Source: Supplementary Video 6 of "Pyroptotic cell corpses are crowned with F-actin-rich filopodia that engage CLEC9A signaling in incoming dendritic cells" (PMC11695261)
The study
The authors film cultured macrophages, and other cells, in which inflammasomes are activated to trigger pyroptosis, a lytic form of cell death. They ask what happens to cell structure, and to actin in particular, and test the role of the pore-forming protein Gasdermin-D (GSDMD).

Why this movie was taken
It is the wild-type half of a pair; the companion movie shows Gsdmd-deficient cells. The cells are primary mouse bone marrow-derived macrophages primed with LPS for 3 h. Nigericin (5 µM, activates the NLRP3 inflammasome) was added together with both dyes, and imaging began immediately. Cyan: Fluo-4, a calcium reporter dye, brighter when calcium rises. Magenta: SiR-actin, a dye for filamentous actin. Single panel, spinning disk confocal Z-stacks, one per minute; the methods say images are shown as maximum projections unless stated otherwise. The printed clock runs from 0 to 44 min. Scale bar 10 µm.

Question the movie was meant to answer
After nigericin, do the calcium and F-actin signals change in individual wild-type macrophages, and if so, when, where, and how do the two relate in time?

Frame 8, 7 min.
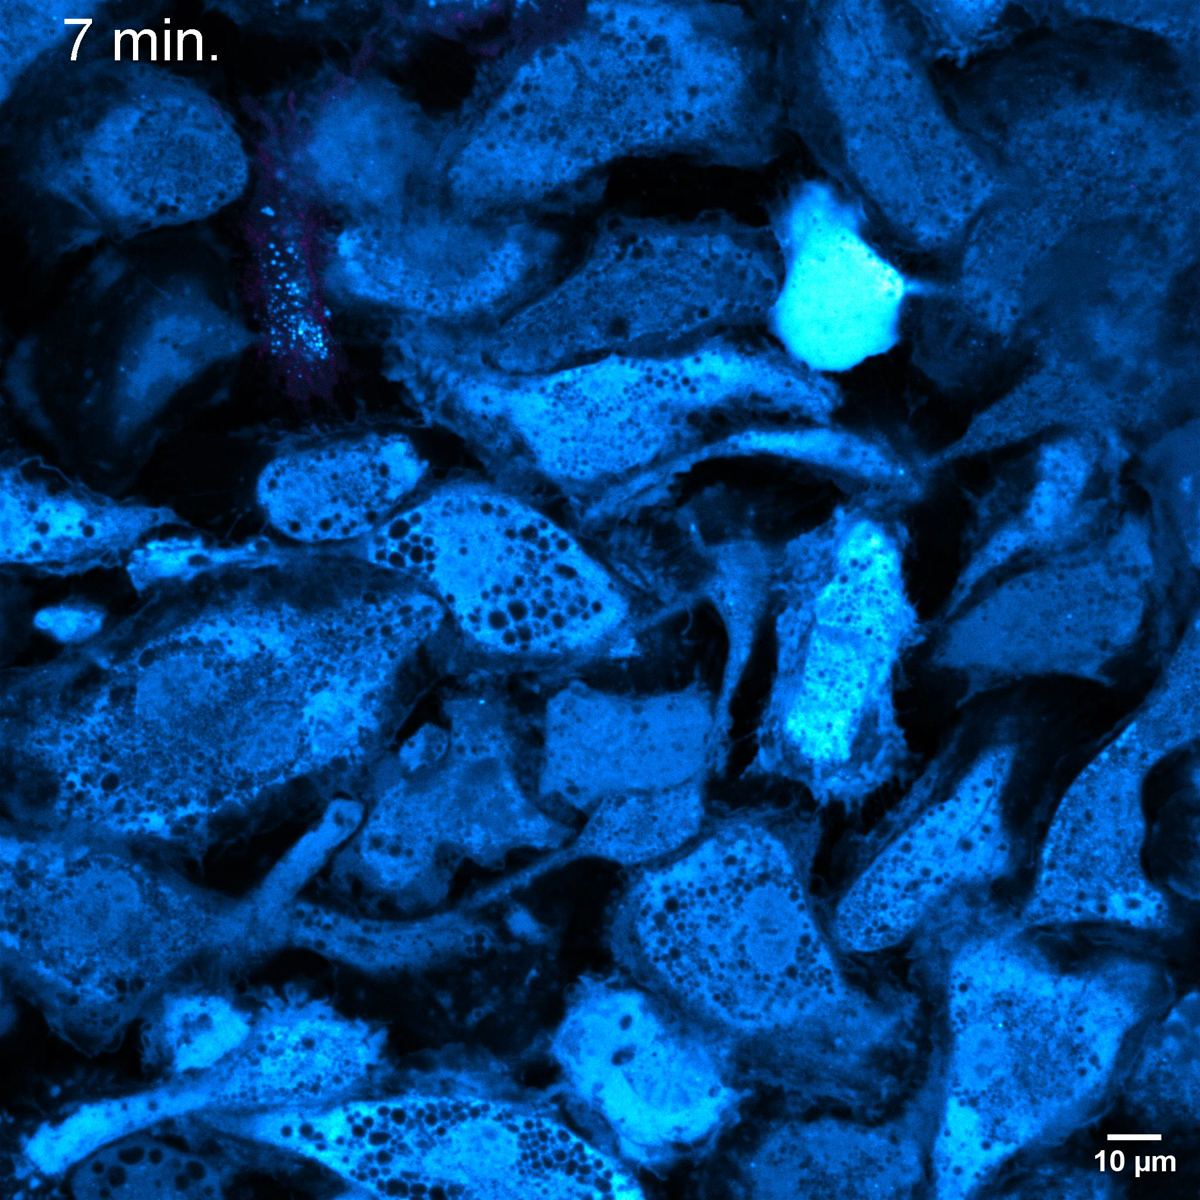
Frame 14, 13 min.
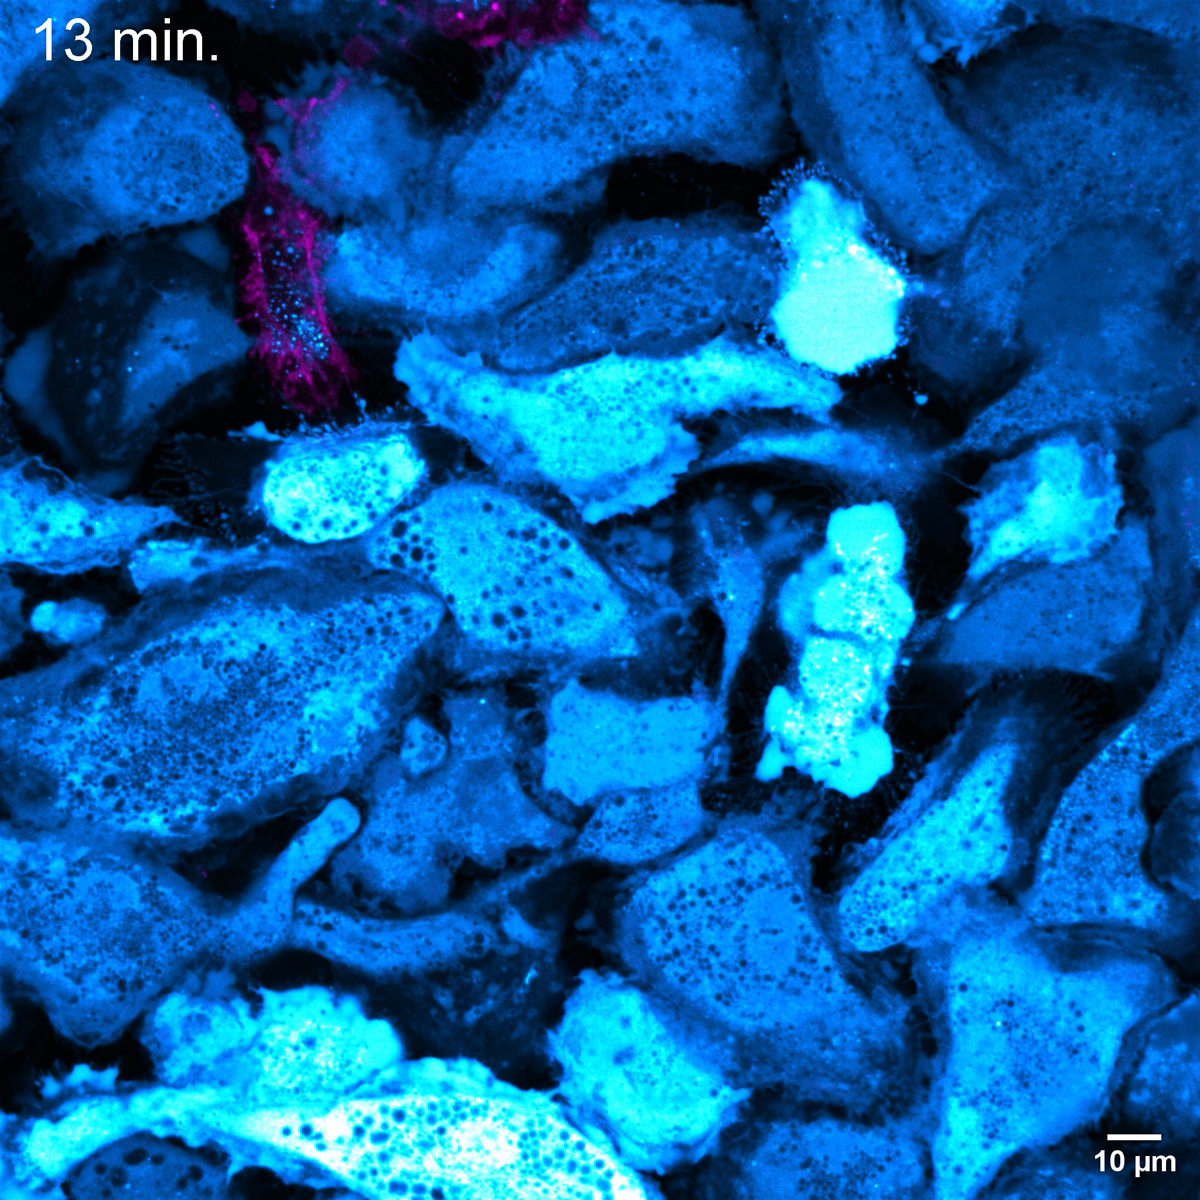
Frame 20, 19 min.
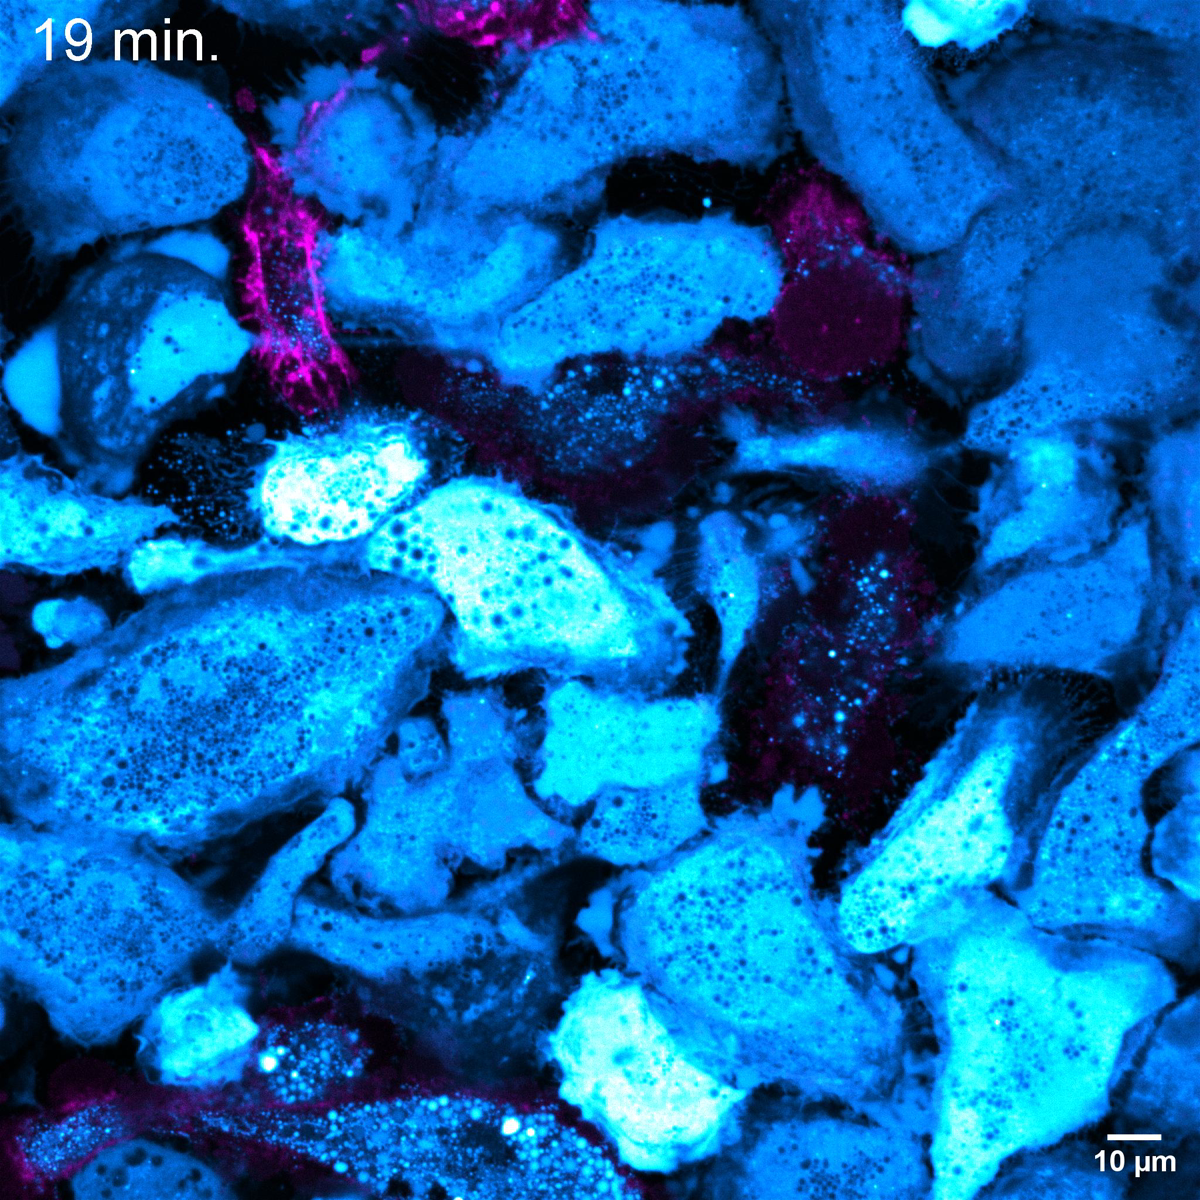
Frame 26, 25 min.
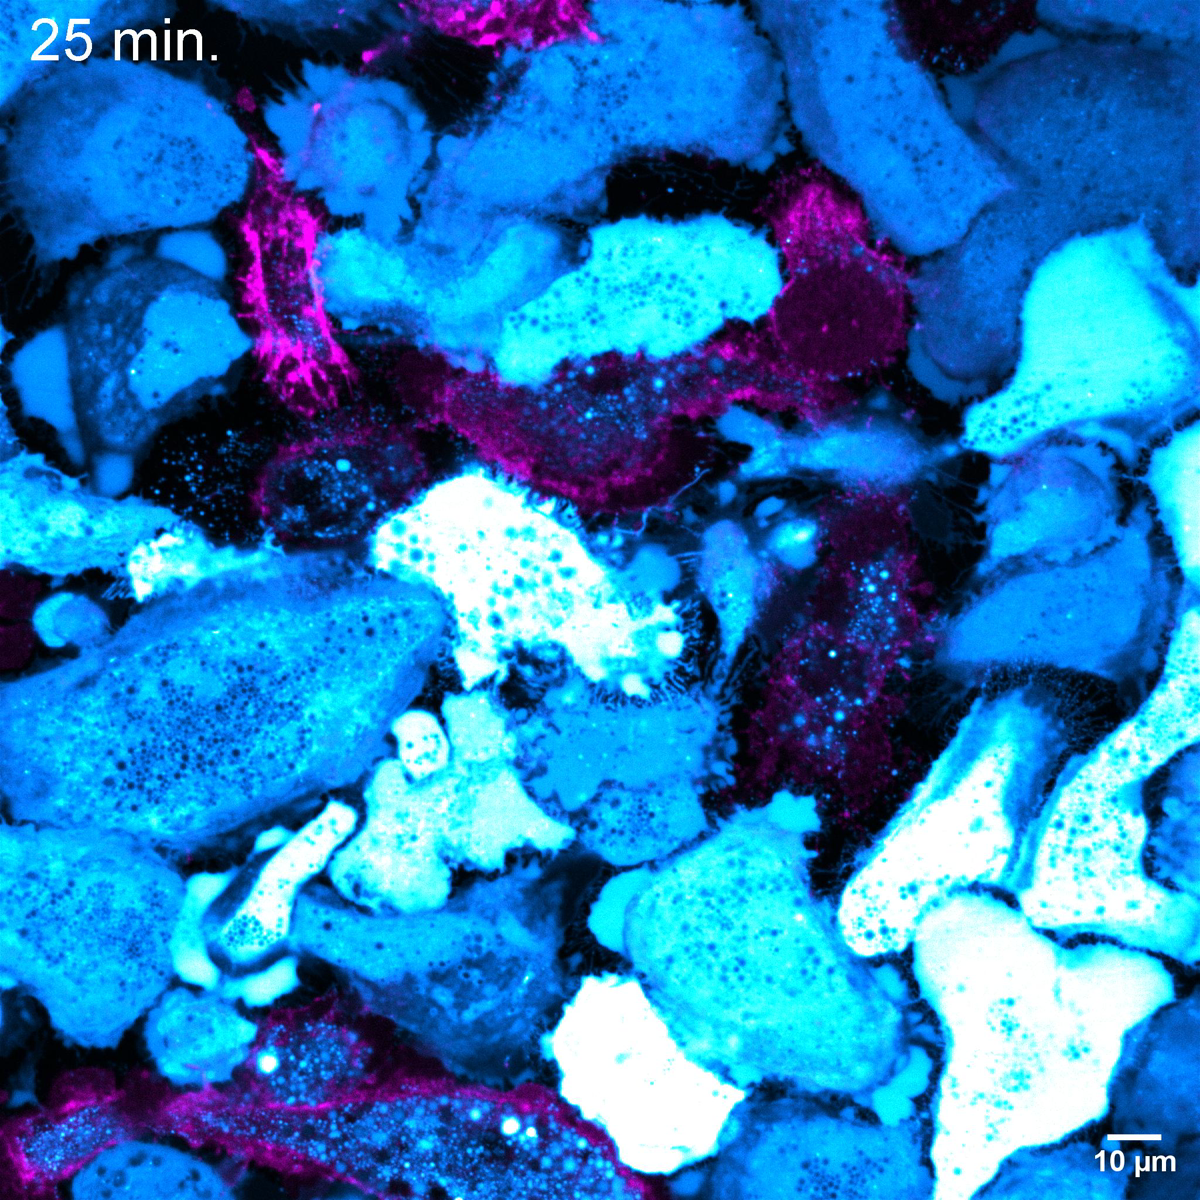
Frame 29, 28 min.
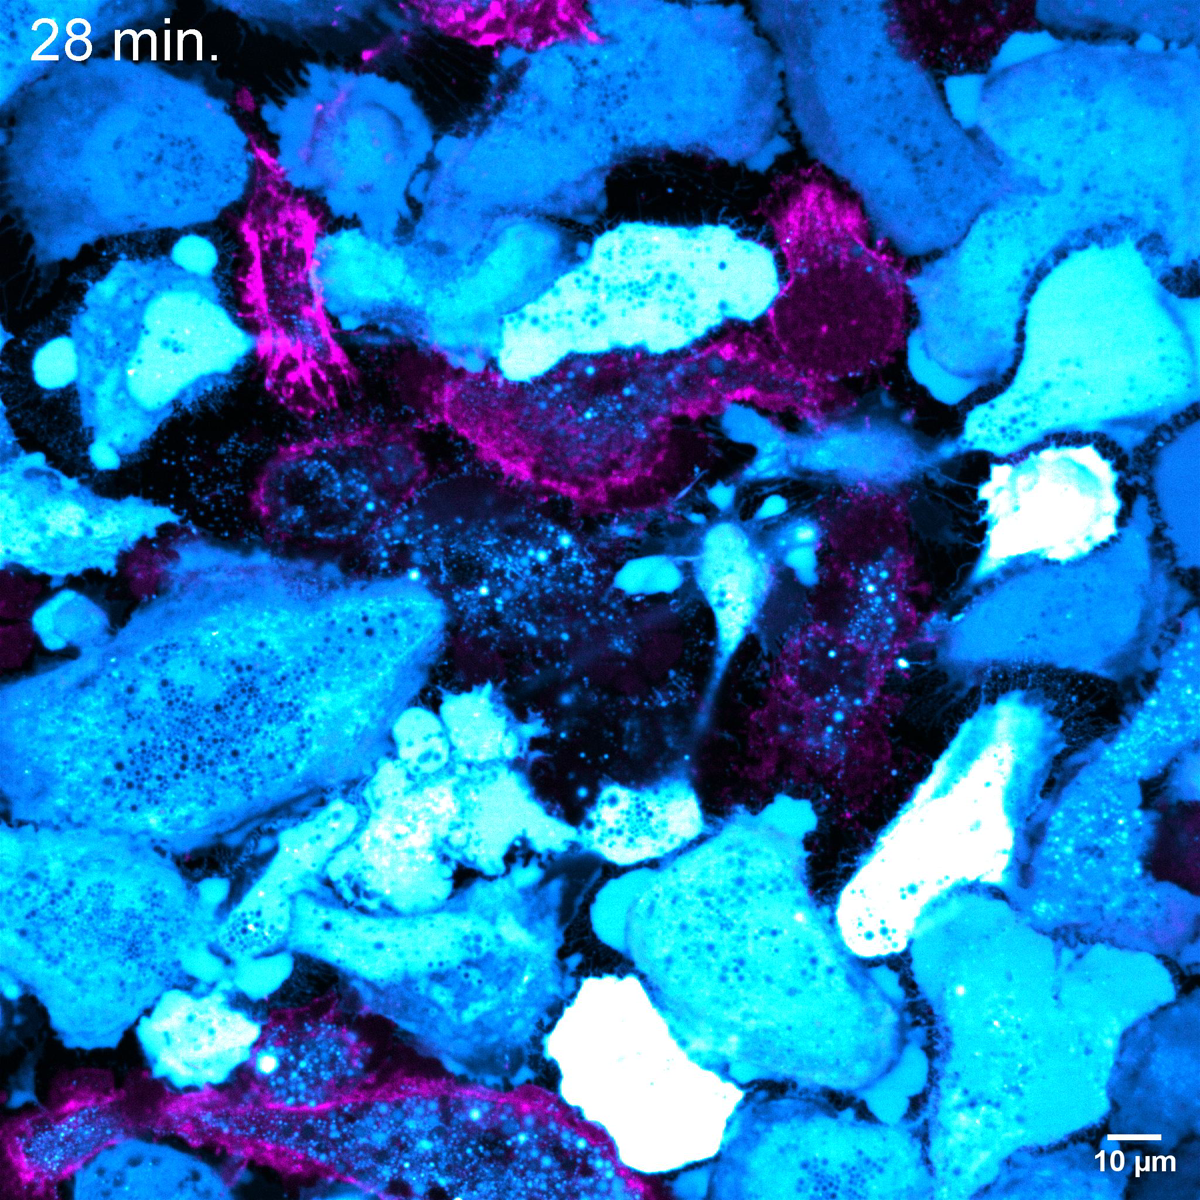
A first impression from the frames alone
SiR-actin gain differs between dead cells more than time since leakage predicts. Seen: the narrow cell empties at about 6-7 min and is strongly SiR-actin positive at its borders by about 17 min. The ruffled central cell empties at 18-19 min and has a strong rim by about 28-30 min. The elongated lobed cell empties by 15 min, earlier than the central cell, yet has only a faint mesh at 30-44 min. Inference: if label were limited only by dye entry after membrane failure, the earlier-emptied cell should be at least as bright. Emptied macrophages therefore probably differ in how much F-actin survives. The weak cell became heavily lobed and emptied abruptly, which could mean cortex loss or severing before rupture. This partly separates F-actin content from dye access, which the notes left unresolved. Thickness, focal range and local dye depletion are alternatives.

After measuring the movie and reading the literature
Dead macrophages take up unequal actin label
In one movie, burst macrophages take up an actin dye on much the same time course but level off at brightness differing about threefold, so time since bursting does not fully explain how bright a corpse is; whether the dim ones really keep less actin was not tested.

Whether dim corpses keep less actin cannot be tested in this movie: it needs thickness, actin before lysis and phalloidin on the same cells. What can be tested is whether brightness simply follows time since rupture.

A pyroptotic macrophage loses Fluo-4 as it bursts, and SiR-actin then labels what remains. The first reader saw an early-emptied lobed cell stay dim while later-emptied neighbours became bright. I outlined 23 cells, excluded pixels where the Fluo-4 colour table leaks into red, and aligned SiR-actin to each collapse. The lobed cell emptied at 15 min and levelled off at 33 units; compact, lower and ruffled cells, emptied at 16-19 min, reached 84, 74 and 89. The gap is 2.1- to 2.4-fold in mean at matched time, whatever the outline width.

The time course is shared. Half-rise is 6-10 min in 7 of 7 plateaued cells, and curve shape is independent of amplitude in 18 cells. Matched-time amplitude does not follow death time (rho -0.11); among the seven, the earlier cell was the dimmer in 9 of 20 pairs. Two other movies show neighbouring corpses at unequal levels.

Several results limit this. At fixed clock time, earlier death does predict brightness (rho -0.59, 23 cells), since late cells are still filling; the four brightest cells all died early. So time matters but is insufficient. The lobed cell is not exceptional: it ranks third to fifth from the bottom of 18 by mean, and the four bright cells are the extremes. Collapse duration is unrelated to label, and a blebbed cell outshone an unlobed one; I find no support for lobing or abrupt emptying as cause. Rim and interior label rise together (rho 0.88), which thickness or a common optical factor would produce as readily as cortex retention.

The likeliest account is a mixture of retained cell body, prior actin and thickness. The paper supports unequal retention: Fig. 4e plots a wide spread of phalloidin area per wild-type corpse, galleries run from dense corpses to isolated filopodia, and the text describes cortex loss and partial shattering. It does not plot live SiR-actin levels per corpse in the figures of this experiment.

What remains new is small: in this movie, unequal plateaus with a shared time course, unrelated to death time once aligned. Cause and any effect on CLEC9A sensing are untested.

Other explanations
1. Thickness, geometry or focal range (about 50% as a main contributor; overlaps with the above). For: rim and interior scale together (rho 0.88); A and B are compact, C ruffled. Against: rim/interior ratio still varies (CV 0.28); A-D/E gap is larger for p95 than median; D, large and long, is bright. Untested directly.
2. Time since leakage or access alone (about 5%). For: rho -0.59 at fixed clock, 23 cells; four brightest all early. Against: matched time rho -0.11 (18 cells); E flat at 33 though it emptied before B, C and D; 9 of 20 pairs reversed; shared half-rise.
3. Dye depletion or bleaching (about 10%). Against: at 39-44 min early cells are flat while cells collapsing from 26 min on still rise 1.7-12 %/min; no trend with x or y. Local competition not excluded.
4. Different initial rather than surviving actin (about 35% contribution). Untestable here: living cells are not SiR-labelled.
5. Lobing or abrupt emptying removes cortex (about 8%). Against: collapse duration rho 0.00; solidity rho -0.45, p 0.06, opposite direction, crude; blebbed I (44) exceeds unlobed H (20). Vacuolated D is bright.
6. Colour-table clipping (under 3%): acts the other way.

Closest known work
PMC11695261 (opened): nearest. Same data; Fig. 4e already shows wide spread in phalloidin area per WT corpse, and the text says rupture removes cortical actin and leaves partial remnants. What is left as new: live, lysis-aligned SiR curves with shared time course but unequal plateau, unrelated to death time.
PMC10611922 (opened by keyword; no match for actin or phalloidin): organelles retained in pyroptotic corpses; no F-actin.
Title/abstract only: PMC11310477 (centrosome loss in pyroptosis), PMC13345548 (calcium-calpain-ALIX and terminal membrane damage), PMC6057488 and PMC8320529 (F-actin on dead cells as DNGR-1 ligand, modified by myosin II or gelsolin). None gives rupture-aligned actin amplitude per corpse in the opening shown. Seven searches found no such paper.

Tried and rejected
Matched-time predictors in 18 cells: collapse time, collapse duration, area, area change, solidity, x and y position; none significant, solidity borderline and opposite to the lobing idea. Fixed-clock comparison did show an effect of collapse time (rho -0.59). Clipping, outline width, duplicates, drift do not explain the gap. Exponential fits poorly constrained in cells followed for under 20 min (tau at its bound in several); half-rise used instead. Interior as an optical control went against a purely cortical effect. Video 1 (LifeAct/SYTOX) cannot report retained actin because LifeAct signal is lost at rupture.

